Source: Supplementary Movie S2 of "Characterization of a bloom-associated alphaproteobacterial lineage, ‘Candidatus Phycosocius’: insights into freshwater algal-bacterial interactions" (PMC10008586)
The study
The authors cultivate a spiral-shaped bacterium, BOTRYCO-1 ('Ca. Phycosocius spiralis'), together with the colony-forming green alga Botryococcus braunii strain Ba10, and compare its form, behaviour and genome with those of related bacteria.

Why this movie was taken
It is part of the basic description of live bacteria with their algal partner. It is a single-panel transmitted-light colour video with no fluorescent marker; green is the natural colour of the algal cells. B. braunii cells are held in a colony by an extracellular matrix (ECM). The bacteria are unstained and very small (1.2-2.6 µm long by electron microscopy). The first frame is a wide circular field and the last a closer view, so magnification changes during the film. The paper describes a two-membered culture (this bacterium plus the alga), but does not state that this clip comes from it. No clock, frame interval, playback speed or scale bar is given.

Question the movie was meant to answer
Where are the bacteria relative to the algal colony and its ECM, and what movement, if any, do they show in different places?

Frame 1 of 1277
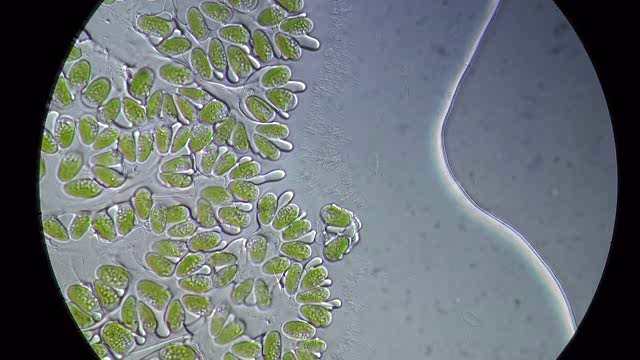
Botryococcus braunii lives as a colony, its cells held in an extracellular matrix that they secrete themselves. In this species generally, the matrix is rich in hydrocarbons and its outer part is a polysaccharide sheath. Algal photosynthesis supplies carbon and oxygen, so the colony surface is a likely niche for bacteria that feed on algal products. The film asks where the bacteria sit around this matrix and whether they move differently in different places.

The colony looks intact and well pigmented. Its oval to pear-shaped cells are filled with green chloroplast and bright granules, probably lipid or starch. Pale matrix separates the cell clusters, and smooth, refractile lobes project between and beyond the outermost cells; these are probably matrix or oil, perhaps squeezed out by the coverslip. A small cell cluster lies just outside the main margin.

A finely grained band follows the colony margin, separated from most of the algal cells by a clearer zone. It is probably a dense bacterial population in or on a transparent outer matrix layer, though individual spirals cannot be resolved at this magnification. The liquid beyond looks far sparser, up to a curved boundary that is probably an air-liquid interface. A single frame cannot show whether the bacteria are swimming, jiggling by Brownian motion or held in place.

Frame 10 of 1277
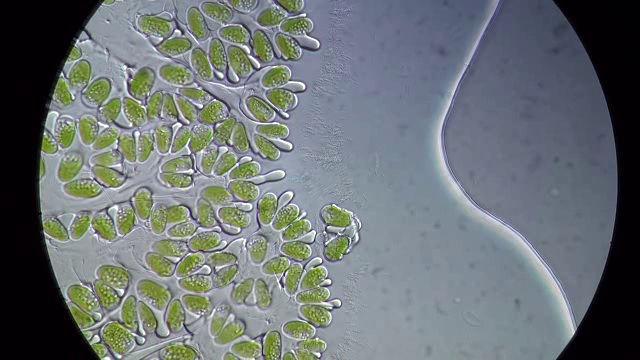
The colony and its finely grained fringe hold their arrangement over these few frames. The algal cells, the refractile lobes and the small outlying cluster all stay in place, so no bulk flow is carrying material past the colony. The grained band also keeps its distance from the algal margin and neither spreads into the open liquid nor closes the clearer zone. That fits bacteria retained by a transparent outer matrix layer, though so short an interval could also miss slow dispersal.

The band's grain looks slightly more distinct, with short streaks that could be individual bacteria or small groups, but video compression softens detail this fine, so it does not show that the cells moved. A few faint grains farther out also stay put, perhaps stuck to the glass or to stray matrix. A stable band does not mean motionless bacteria: each cell could still wriggle or jiggle locally below what this magnification resolves.

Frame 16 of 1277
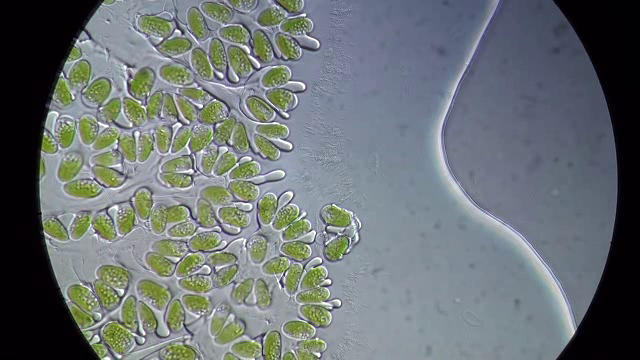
The colony and its bacterial fringe did not visibly change over these six frames. Algal cells, lobes and the granules inside the cells keep their places, and the grained band stays at the same distance from the colony margin. Any bacterial movement is too small or too slow to show at this magnification, so this stretch does not separate attached cells from ones wriggling in place.

The still colony does show its architecture. Many algal cells sit side by side in pairs with a refractile wedge between them, probably sister cells: in B. braunii generally, daughters stay together after division and keep secreting matrix around their bases. The broad matrix between clusters carries a few fine strands but none of the dense grain seen outside. The bacteria therefore seem concentrated on the colony's outer side, perhaps because the inner hydrocarbon-rich matrix is hard to enter, although thick algal layers could hide scattered cells.

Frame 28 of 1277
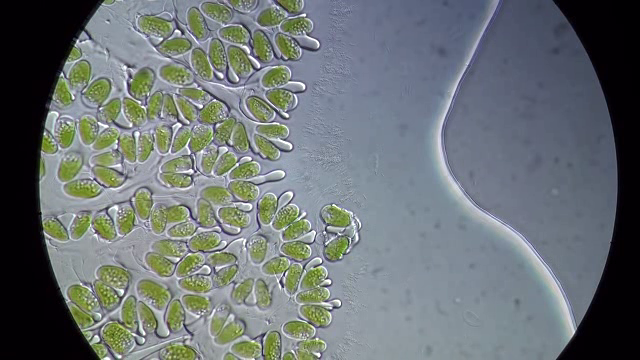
The colony and its dense bacterial fringe again hold still over these twelve frames: algal cells, outlying cluster and grained band all keep their positions, and the clear zone stays open. Faint changes in the band's texture are no larger than the frame-to-frame flicker. In the sparse liquid beyond, however, a faint speck becomes a distinct short streak and seems to shift by about a micrometre, on a rough scale from algal cell size. It is probably a bacterium moving or coming into focus, though video coding makes so faint a detail uncertain.

The refractile lobes neither lengthen, detach nor merge, so the colony is not visibly expelling oil or matrix at this moment. Similar material also lies deep in the colony, as narrow wedges between paired cells that often end in a rounded tip. The marginal lobes are therefore probably the exposed ends of the same secreted material, which modestly favours a regular feature of colony structure over squeezing by the coverslip alone. Pressure during mounting could still have enlarged them before filming: in pressed colonies of this race, lipid is seen exuding around the margin (PMC3855424).

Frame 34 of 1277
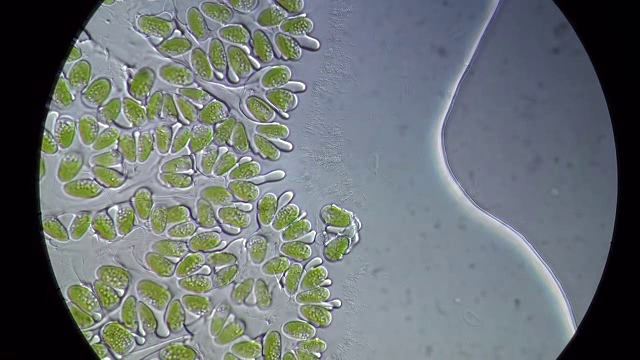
The colony and its dense bacterial fringe did not visibly change over these six frames. The algal cells, lobes and outlying cluster stay put, and the grained band still stands off from the colony margin, so the bacterial population is neither dispersing nor closing in. Local wriggling remains unresolved there. The lone streak in the sparse liquid now lies about a micrometre farther along, so at least one cell outside the fringe is probably mobile, though it is barely resolved.

The still colony does suggest that its algal cells are polarised. In several sister pairs the bright granules gather toward one end of each cell, often the end where the refractile wedge between them broadens, while chloroplast fills more of the rest. If the granules are lipid and the wedge is secreted material, this could mean that storage and secretion share one side of the cell, but transmitted light cannot identify either, and not every cell shows the pattern. No granule visibly moves toward or enters a wedge, so secretion itself is not seen here.

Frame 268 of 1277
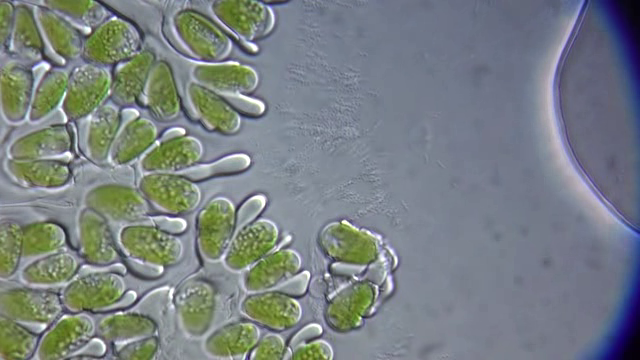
The bacteria are arranged in the colony's fringe rather than spread evenly through it. At the higher magnification the grained band resolves into patches and short rows of bacterium-sized grains, many pointing outward, with a feathered outer edge. They probably line fibrils or folds of a transparent outer sheath; a fibrous polysaccharide sheath is known in some other B. braunii strains. Rows left by growth and division in place would look similar, and the spiral shape is still not resolved.

Allowing for the zoom, the band keeps its distance from the colony over this much longer interval, which strengthens the case for retention. Even the faint streak in the open liquid holds its place, so it is probably anchored rather than swimming. The clearer zone is not empty: sparse dark specks, perhaps out-of-focus bacteria, lie along its outer part.

The lobes keep their shapes, so secretion is still not visible. The outlying pair has a crumpled, angular border, perhaps torn matrix.

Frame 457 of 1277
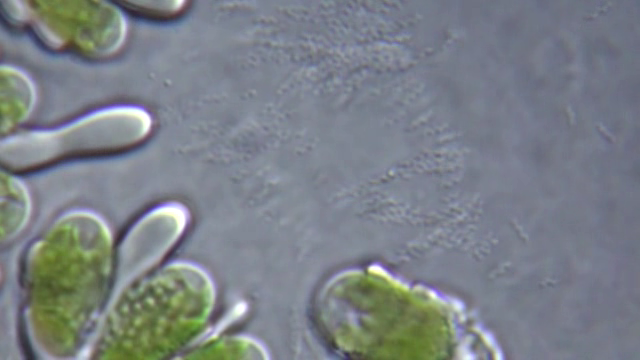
The bacteria remain gathered outside the colony in the same scalloped, outward-pointing rows, now separable into many bacterium-sized grains. Allowing for the continuing zoom, most rows keep their arrangement, so retention still fits better than free swimming for the dense population. Some patches are sharp while those nearer the long lobe are blurred, so the population probably spans several depths of a transparent sheath. Scattered grains come close to this lobe's tip, so the clearer zone is thinly populated here rather than a complete gap.

Beyond the fringe most short streaks hold both place and angle, so they are probably tethered. One, with a zigzag outline, is about the length expected for a single spiral cell. Near the outlying pair, by contrast, a small beaded cell comes into view by frame 361, rests there until about frame 442, then disappears. By frame 451 a similar cell lies roughly 2 µm away, judged from algal cell size, while the neighbouring streaks hold still. If it is the same cell, it swam about a body length; otherwise two cells entered and left the focal plane. Either way, some bacteria outside the fringe are mobile.

The lobes do not visibly grow. The longest has a waist and an internal boundary, perhaps two secretory episodes or overlapping lobes.

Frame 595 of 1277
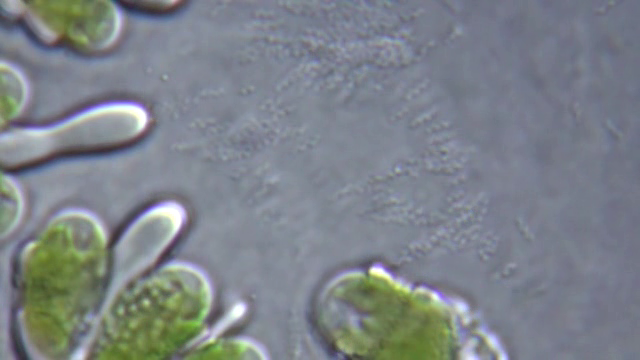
Most of the bacterial fringe stays in place over these 138 frames, but cells at and beyond its outer edge do not. After allowing for a slight further zoom, the inner and lower patches keep their grains in register, so those cells seem held singly in the outer matrix. The grains along the fringe's outermost edge partly change their arrangement, while equally faint streaks in the sparse zone keep theirs, so focus or compression alone does not explain it. Bacteria near the matrix surface are probably freer to wriggle or change places.

Most streaks beyond the fringe, including the zigzag one, keep angle and place. The mobile cell near the outlying pair does not: it is gone at frames 460-463, reappears at frame 466 and moves back toward the pair by nearly 2 µm, settling by about frame 475. It then stays as a faint, partly defocused streak. A swimmer that repeatedly stops, or a cell on a flexible tether, would look like this.

The longest lobe does not clearly extend. A tiny dark point at its tip persists; it could be an attached bacterium or debris.

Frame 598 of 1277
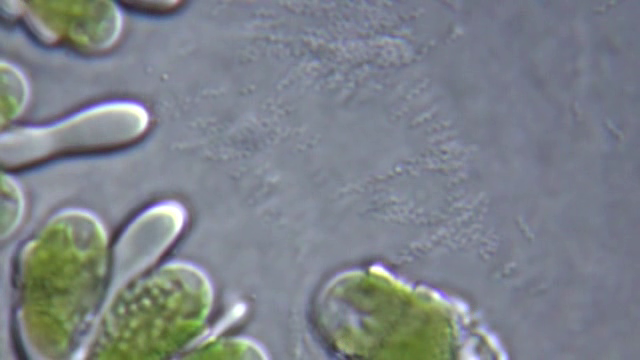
The bacterial fringe did not visibly change over these three frames: the rows, single grains and anchored streaks beyond it keep their places and angles. Fast swimming could carry a bacterium about a body length in such a short time if the film runs near real speed, and no resolved cell does that. Brownian jiggle or slow wriggling would be too small to show, so this stretch argues against rapid swimming but not against small movements in place.

The still algal cells show some internal organisation. Beside the shorter lobe, one cell's chloroplast stops short of its outward end, leaving a clear, notched cap, probably cytoplasm or a vacuole. Its neighbour, across the base of the same lobe, is packed with rounded granules but also has a clear outer tip. Granule content thus differs between adjacent cells, so the link suggested earlier between granules and secretion remains tentative. Neither lobe extends.

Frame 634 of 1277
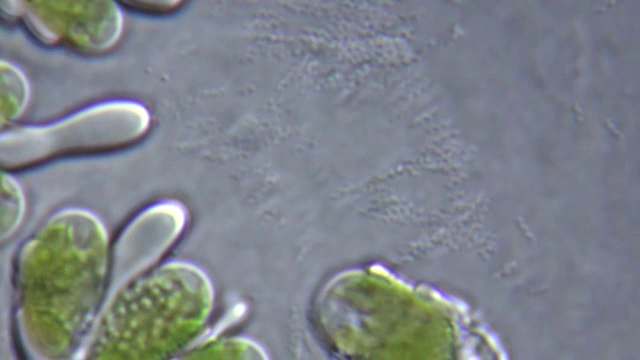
Most of the bacterial fringe stays fixed over these 36 frames: its rows keep their spacing and angles, and no resolved cell crosses the clearer zone or leaves for open liquid. Most bacteria are therefore still behaving as cells held in an outer matrix layer. At the outermost edge of the middle patch, however, individual grains shift relative to one another while the patches nearer the colony and the lone streaks keep their pattern. The surface cells probably wriggle or change places within a softer margin.

The differences among isolated cells are weaker evidence. One streak beyond the fringe looks more beaded and a grain near the longest lobe's tip is more distinct, but the focus sharpens in this interval and none of these cells clearly leaves its place.

A faint beaded line lies between the main colony and the outlying pair. It may be bacteria along a matrix strand or fold linking the two, though its grains are barely resolved. The algal lobes do not extend.

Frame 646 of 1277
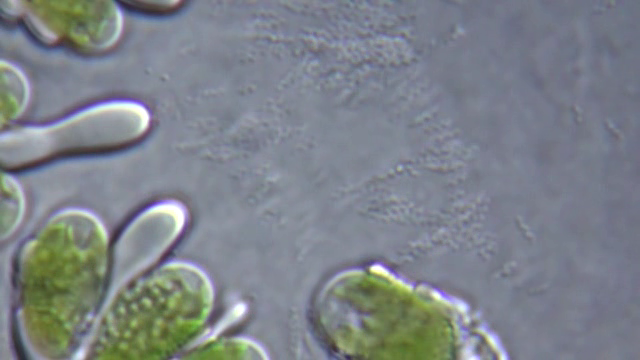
The bacteria, both in the fringe and isolated beyond it, mostly stay held in place over these twelve frames. Three separate streaks in the sparse outer zone keep their positions, angles and mutual spacing, so tethering remains the best reading for them. Small changes in the upper streak's outline are no larger than the flicker between frames, so they do not show wriggling.

The zigzag streak keeps its regular bends and is a little under a quarter as long as the large algal cell beside the shorter lobe. If that cell is roughly 10 µm long, as is common in B. braunii, the streak is just over 2 µm, within the range known for this bacterium. Free-swimming cells in the study's other film show the same regular bends, so it is probably a single spiral bacterium rather than a chain.

A faint line reaches the upper streak and could be a thin matrix strand anchoring it. If so, the transparent outer matrix extends beyond the dense fringe, although attachment to the glass would also hold these cells. The algal lobes are unchanged.

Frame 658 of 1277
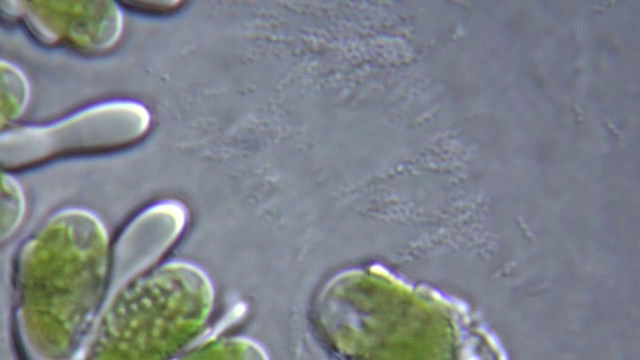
The bacteria again hold their places, in the dense fringe and as isolated cells, with no resolved swimming over these twelve frames. Even two lone grains in the sparse zone above the longest lobe's tip keep their spacing and their distance from the lobe. If they are bacteria, a gel-like matrix probably fills this clearer zone too, rather than open liquid; attachment to the glass would look the same.

Using the rough scale from the large algal cell, a free bacterium-sized particle would diffuse close to a micrometre in this interval if the film runs near real speed. That should be visible, so the note at frame 598 was too cautious about free Brownian motion: its absence supports tethering, although smaller wriggles could still be missed.

Some of the fringe's fine texture is softer, but video compression can cause this and the neighbouring rows have not moved, so it does not show bacteria leaving. The algal lobes do not extend.

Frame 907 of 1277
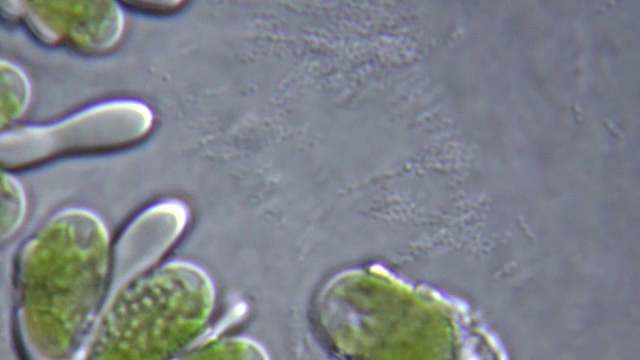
The bacterial fringe is moving unevenly, not as one layer. The middle row, marked by a bright grain, slides outward along its own axis by about half a micrometre on the rough scale, steadily through the interval and with its grains largely in order. The patches around it shift only about 0.1 µm, much like the algal margin, while the outlying alga and far streaks hold still. Slow matrix flow drawing this row out would fit; so would cells pushing along it by growth or gliding.

A few single cells move much more. Near the longest lobe, one in the inner fringe travels outward by nearly 2 µm between frames 799 and 850, then stops, while its neighbours keep their places. At the fringe's lower corner a grain reaches toward the zigzag cell by most of a micrometre between frames 874 and 877. Such brief, individual moves are better explained by active motility in a soft matrix than by passive creep.

The longest lobe also lengthens slightly: its tip moves outward about 0.15 µm while its waist barely shifts. Slow extrusion, perhaps under coverslip pressure, would do this; tilting cannot be excluded.

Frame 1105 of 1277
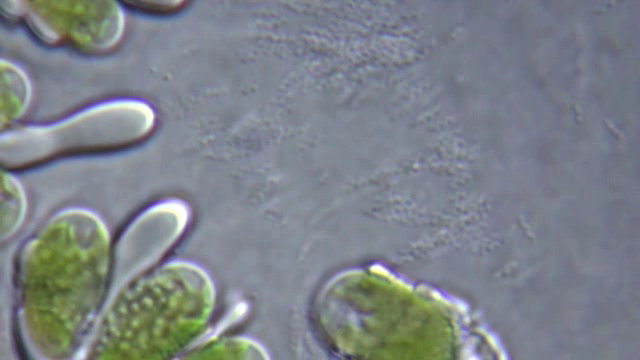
The middle row of bacteria continues to slide outward along its axis, by another half micrometre on the rough scale and at a steady pace, while the neighbouring patches and algal margin shift only 0.1 µm or less. The row is therefore moving through or with a local strip of matrix, rather than the whole outer layer creeping as a sheet. Its outer end changes its grain pattern most, so cells there also change places individually, whereas the patches nearer the colony stay in register.

At the fringe's lower corner, the grain that had been pointing toward the zigzag cell separates from the corner between frames 1039 and 1051. It then lies as a faint short streak close beside that cell. It is probably a bacterium loosening from the matrix edge, though part of it may lie out of focus.

The longest lobe keeps lengthening slowly, its tip moving out a little over 0.1 µm while its waist hardly shifts. The two lone grains above that tip move outward by a similar small amount, so they are more likely in the same soft matrix than stuck to the glass. The outlying alga and the far streaks stay put.

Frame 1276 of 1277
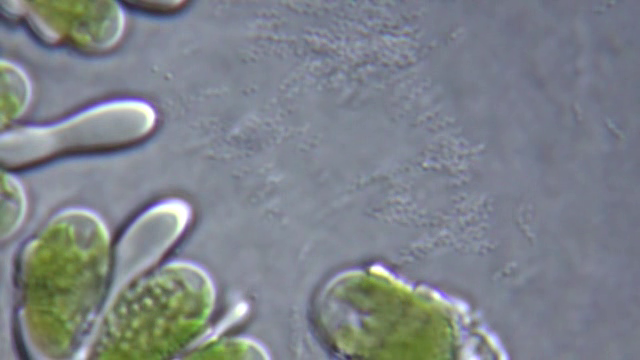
A bacterium at the fringe's edge is visibly mobile. From about frame 1144 a second short streak lies between the fringe's lower corner and the zigzag cell, meeting it at an angle. It vanishes by frame 1225, and by frame 1228 a similar beaded cell lies on the zigzag cell's outer side, roughly 2-3 µm away. It withdraws farther around frames 1252-1255, then returns to the zigzag cell's outer end. If this is one cell, it swims in short darts and pauses between them. The zigzag cell itself hardly moves, and its broader, curved outline at the end comes from the second cell lying against it, not from flexing.

Near the longest lobe, the inner-fringe cell that moved earlier shifts outward again around frames 1228-1240 and merges with its neighbours. The middle row slides another half micrometre or so, while the surrounding patches move less than 0.1 µm. A brief focus change near frames 1175-1207 interrupts but does not cause these moves. The longest lobe extends only slightly more.

Overall, most bacteria are held in the transparent outer matrix beyond the algal cells, those at its outer edge rearrange, and a few single cells dart within it or just outside it.

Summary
B. braunii* secretes the matrix that holds its colony together, and the bacteria gather in a band beyond the outermost algal cells, probably in a transparent outer sheath that keeps them near algal products. Frames 1-34 show this band, separated from most algal cells by a clearer zone. As magnification rises, until about frame 463, the band resolves into outward-pointing rows of bacterium-sized grains.

Three kinds of behaviour then appear. Most fringe cells keep their places through frame 1276, shifting only 0.1-0.2 µm with the algal margin. Cells at the fringe's outer edge rearrange, and the middle row slides steadily outward by about 2 µm between frames 466 and 1276. A few single cells dart a body length and stop: near the outlying pair (frames 442-475), in the inner fringe (799-850) and around the zigzag cell (1222-1258). Sizes assume an algal cell of about 10 µm. The longest lobe also lengthens slowly, by about 0.3-0.4 µm.

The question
The movie answers much of it. Bacteria lie outside the algal cell margin, densest in the fringe, sparse in the clearer zone and beyond. The authors title the film colonization inside the ECM, which fits, but the sheath itself is invisible here; the related 'Ca. P. bacilliformis' was found on the matrix's outer surface, not within it (PMC4486929). Thick algal layers could hide others.

Movement differs by place: held in most of the fringe, shuffling at its outer edge, and intermittent darting by a few cells in or beside it, while several far streaks stay fixed, perhaps on the glass. In the study's other film, spiral cells swim continuously in open liquid, so the held cells here are restrained, inactive or both. Speeds cannot be given without a timebase, and cells that leave focus cannot be followed.

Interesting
First, bacteria deeper in the fringe are still while those at its edge rearrange. The matrix may be looser at its surface, or cells there may be more active. I am confident of the pattern, not its cause. Killed colonies and embedded beads would separate passive from active motion.

Second, the middle row slides outward past neighbours that barely move. Local matrix flow, growth within the row or gliding could drive it. Sheath fibrils stretching outward from algal apices, 4-7 µm long in another race B study (PMC3855424), could guide such rows, though this band reaches farther. Staining the polysaccharide during time-lapse would test this.

Third, a bacterium comes and goes beside the zigzag cell, which stays put. It may be a swimmer meeting a tethered cell, perhaps a step between free and attached life. I am fairly sure that a second cell moves, less sure that it is always the same one. High-speed imaging of labelled cells through several depths would show it.

